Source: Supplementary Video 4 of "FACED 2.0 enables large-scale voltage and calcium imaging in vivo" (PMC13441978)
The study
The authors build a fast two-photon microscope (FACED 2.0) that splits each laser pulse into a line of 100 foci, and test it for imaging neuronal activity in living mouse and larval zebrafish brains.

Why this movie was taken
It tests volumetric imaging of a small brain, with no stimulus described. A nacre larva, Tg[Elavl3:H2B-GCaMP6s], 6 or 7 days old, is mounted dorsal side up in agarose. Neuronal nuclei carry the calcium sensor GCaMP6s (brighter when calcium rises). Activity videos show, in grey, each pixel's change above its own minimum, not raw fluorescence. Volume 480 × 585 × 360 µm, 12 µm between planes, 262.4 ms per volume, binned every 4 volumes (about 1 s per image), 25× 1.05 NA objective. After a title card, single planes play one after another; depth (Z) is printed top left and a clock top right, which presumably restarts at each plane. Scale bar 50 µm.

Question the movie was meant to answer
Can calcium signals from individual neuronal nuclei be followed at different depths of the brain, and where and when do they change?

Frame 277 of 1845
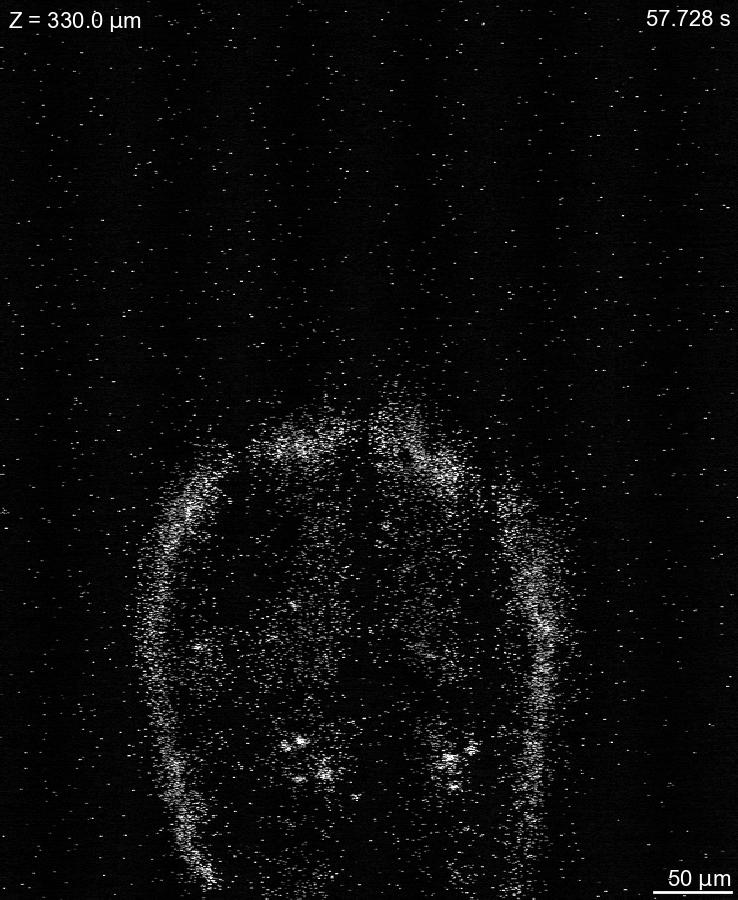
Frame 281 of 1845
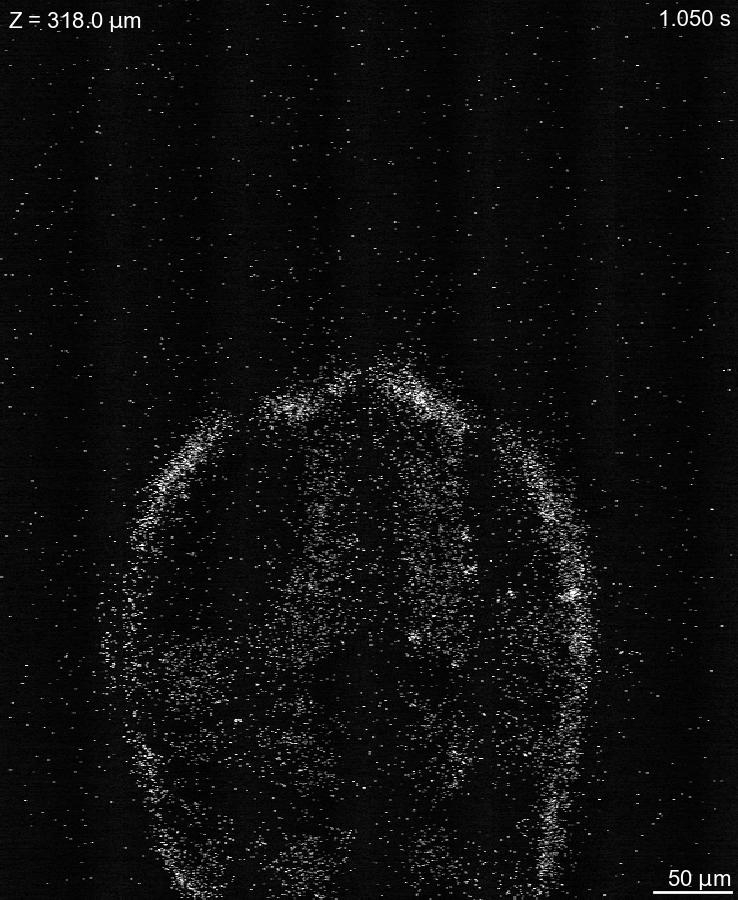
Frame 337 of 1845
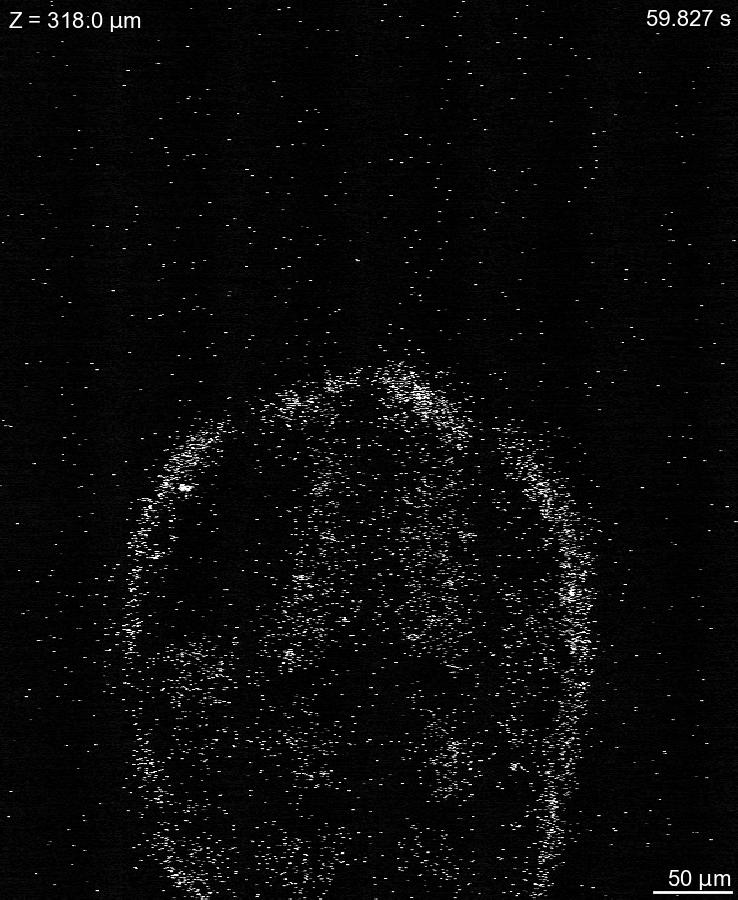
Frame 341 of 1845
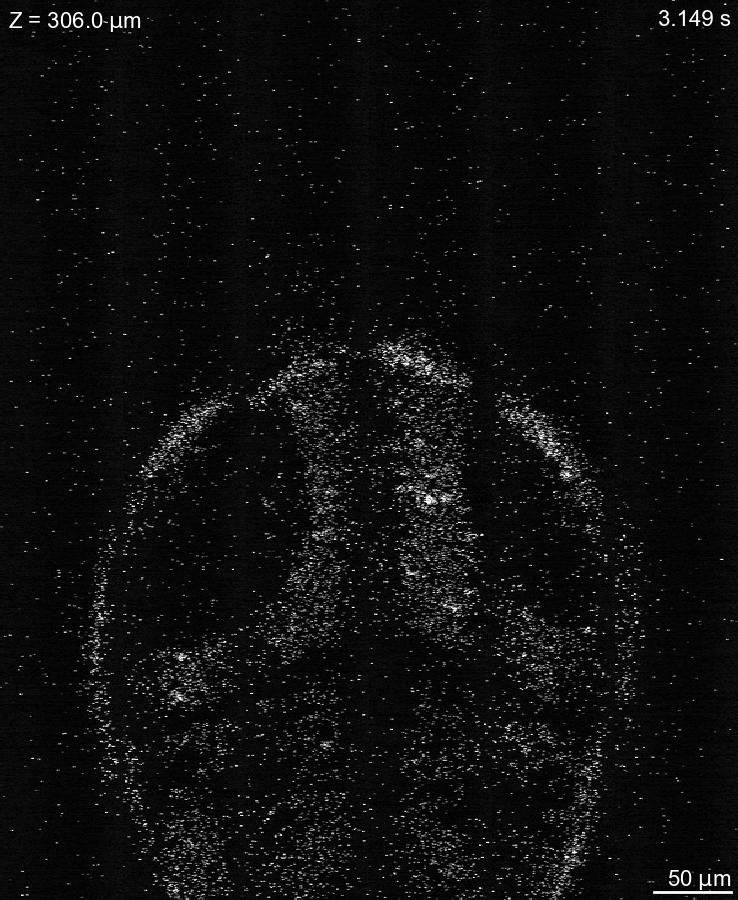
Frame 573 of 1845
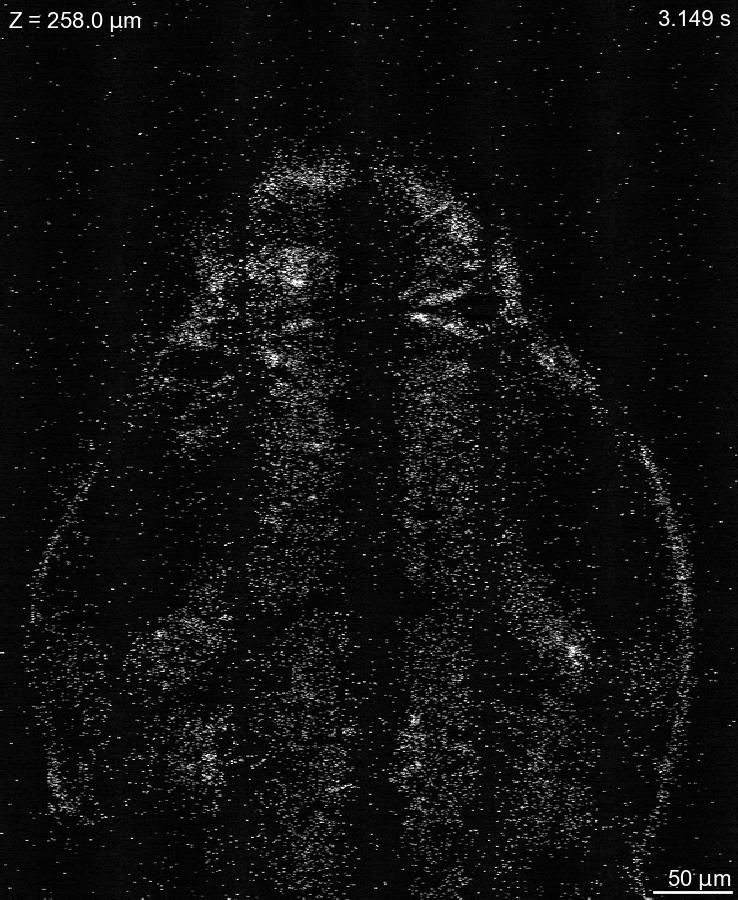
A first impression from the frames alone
The ringed habenular group starts high and fades within about 16 s, possibly a response to the start of the recording. Seen: at 270 µm one group surrounds a dark core and its partner is more filled. The notes report cells of the ringed group bright at 1-3 s and largely faded by 16 s at both 282 and 270 µm. Elsewhere a 306 µm tectal cell, a 258 µm wing spot, a 210 µm caudolateral cell and a 78 µm midline group also begin bright and fall within about 9-20 s. Known: larval habenulae are left-right asymmetric, and the left dorsal habenula can respond to light. Inference: laser or scanner onset, perceived as light or sound, may excite these cells, followed by adaptation. Cells caught by chance at the end of spontaneous events could look the same.

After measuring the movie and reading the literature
Some habenular neurons begin bright, then fade
In one young zebrafish, about 14 bright spots, probably single cells, on one side of what is probably the habenula were brightest when the recording began and faded within about 16 seconds, but a second recording did not show this, so it cannot be tied to the microscope switching on.

The habenulae are paired forebrain nuclei in front of the tectum, known to respond to light. Two nuclei at 282-258 µm fit that position, one forming a ring around a dark core; identification is by place and shape only.

What speaks against the claim comes first. The proposed onset response needs repeated onsets, which do not exist, and its one available repeat fails: in Video 5 habenular means hold or rise. The first reader's refuting test is also not passed: 24 habenular spots fall at the start but 15 rise, and elsewhere 206 fall and 245 rise. The plane at 258 µm has no excess, and the ringed nucleus as a whole does not dim.

What remains is narrower but real. On the ringed side 17 spots fall at the first sample, 11 at the next and 0-7 later; the other side's 7 is matched later in the minute. The excess lies at 282 and 270 µm: 14 spots. They decline with a time constant near 4 s and are at baseline by about 14-16 s, as the first reader noted. Shuffling later frames never gave more than 17 for both sides, against 24. Bleaching and gain are far too small. A slight axial settling is hinted at in the first samples of all three planes; it would not easily spare steady structures or pick one side, but I cannot exclude a contribution.

Is it an onset response? The habenular cluster of 22 spots is equalled by a telencephalic cluster starting near 30 s, so such groups occur without an onset. The start is nevertheless the busiest window of the minute, and in Video 5 all 18 planes measured begin somewhat brighter than about 11 s later, chiefly the hindbrain, which falls 21-29%. Part of that is a shared background change, and the hindbrain rises again, less strongly, near 36 s. Both records thus open with activity, in different regions.

I favour cells that were already active when the record began (about 60%), with an onset response (25%) and axial settling (10%) behind it. Seen: the fade of 14 spots. Untested: its cause, and whether the ringed side is left.

The nearest paper, PMC5670518, shows that visible imaging light activates the dorsal left habenula; infrared onset was not tested in the passages I read. The source paper plots all traces, with unlabelled rows bright for the first 8 s in Extended Data Fig. 9b, and calls the activity spontaneous. This is one modest event in one fish, useful mainly as a caution about the first seconds of such recordings.

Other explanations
1) Scan or laser onset excites the cells, then adaptation: about 25%. The needed test (repeated on/off trials, blinded fish) cannot be run. Against: no habenular repeat in Video 5 at 121 mW against 78 mW; 24 falling against 15 rising; weaker or no red responses in this pathway and 920 nm lies further out. For: habenular light-ON responses are known and left-biased; the start is the busiest window; in Video 5 all 18 planes measured begin with a higher mean than 5 samples (about 11 s) later, hindbrain means fall 21-29% (217.5 µm 57.9 to 41.3) and early habenular falling counts (24, 24, 38, 34) exceed the middle ones (11-18), though later ones reach 39 again. A shared background change contributes: Video 5 background also dips and recovers, and a smaller hindbrain rise returns near 36 s with no onset. 2) Axial settling at the start brings cells out of focus: about 10%. For: the small consistent shift of the match index and the high rising count. Against: falls are concentrated on one side and steady structures do not dim. 3) Noise, selection or display: about 5%; shuffle maximum 17 against 24. Bleaching and gain are excluded by size. Image handedness is unknown, so ringed side cannot be called left habenula.

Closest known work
Nearest: PMC5670518 (opened): onset of the blue light exciting the sensor activates the dorsal left habenula (n = 5 fish). Same: habenular activity at the start of imaging light. Differs: visible light, controlled repeats. PMC3969106 (opened): two-photon imaging, 625 nm flashes excite mainly left dorsal habenula, needing the eyes. PMC5481326 (opened): sustained habenular response to blue, not red. PMC9450562 (opened): same H2B-GCaMP6s line; habenula spontaneously active with low covariance, which speaks somewhat against a coordinated spontaneous event; two-photon chosen because confocal light evokes responses. PMC3620503 (opened): light-sheet authors expected rapid habituation and saw no systematic change in activity. Left as new: only that 14 ringed-side spots start high in one 920-nm record. A 920-nm onset response would be new in the papers found (7 searches), but is not shown.

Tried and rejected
Peak-time histogram by robust z-score: noise-dominated, no start excess. Choosing cells by first-frame brightness: circular, so sliding windows, mirrored rising test and shuffles were added. Bleaching or gain: rejected. Lateral drift: rejected; small axial settling: not fully excluded. Brain-wide onset response in Video 4: not supported. Excess at 258 µm and on the image-right side: not found. Habenular repeat in Video 5: not found. Not tested one by one: the first reader's cells at 306, 258 (wing), 210 and 78 µm. Cannot be run: repeated onsets, blinded fish, handedness marker.

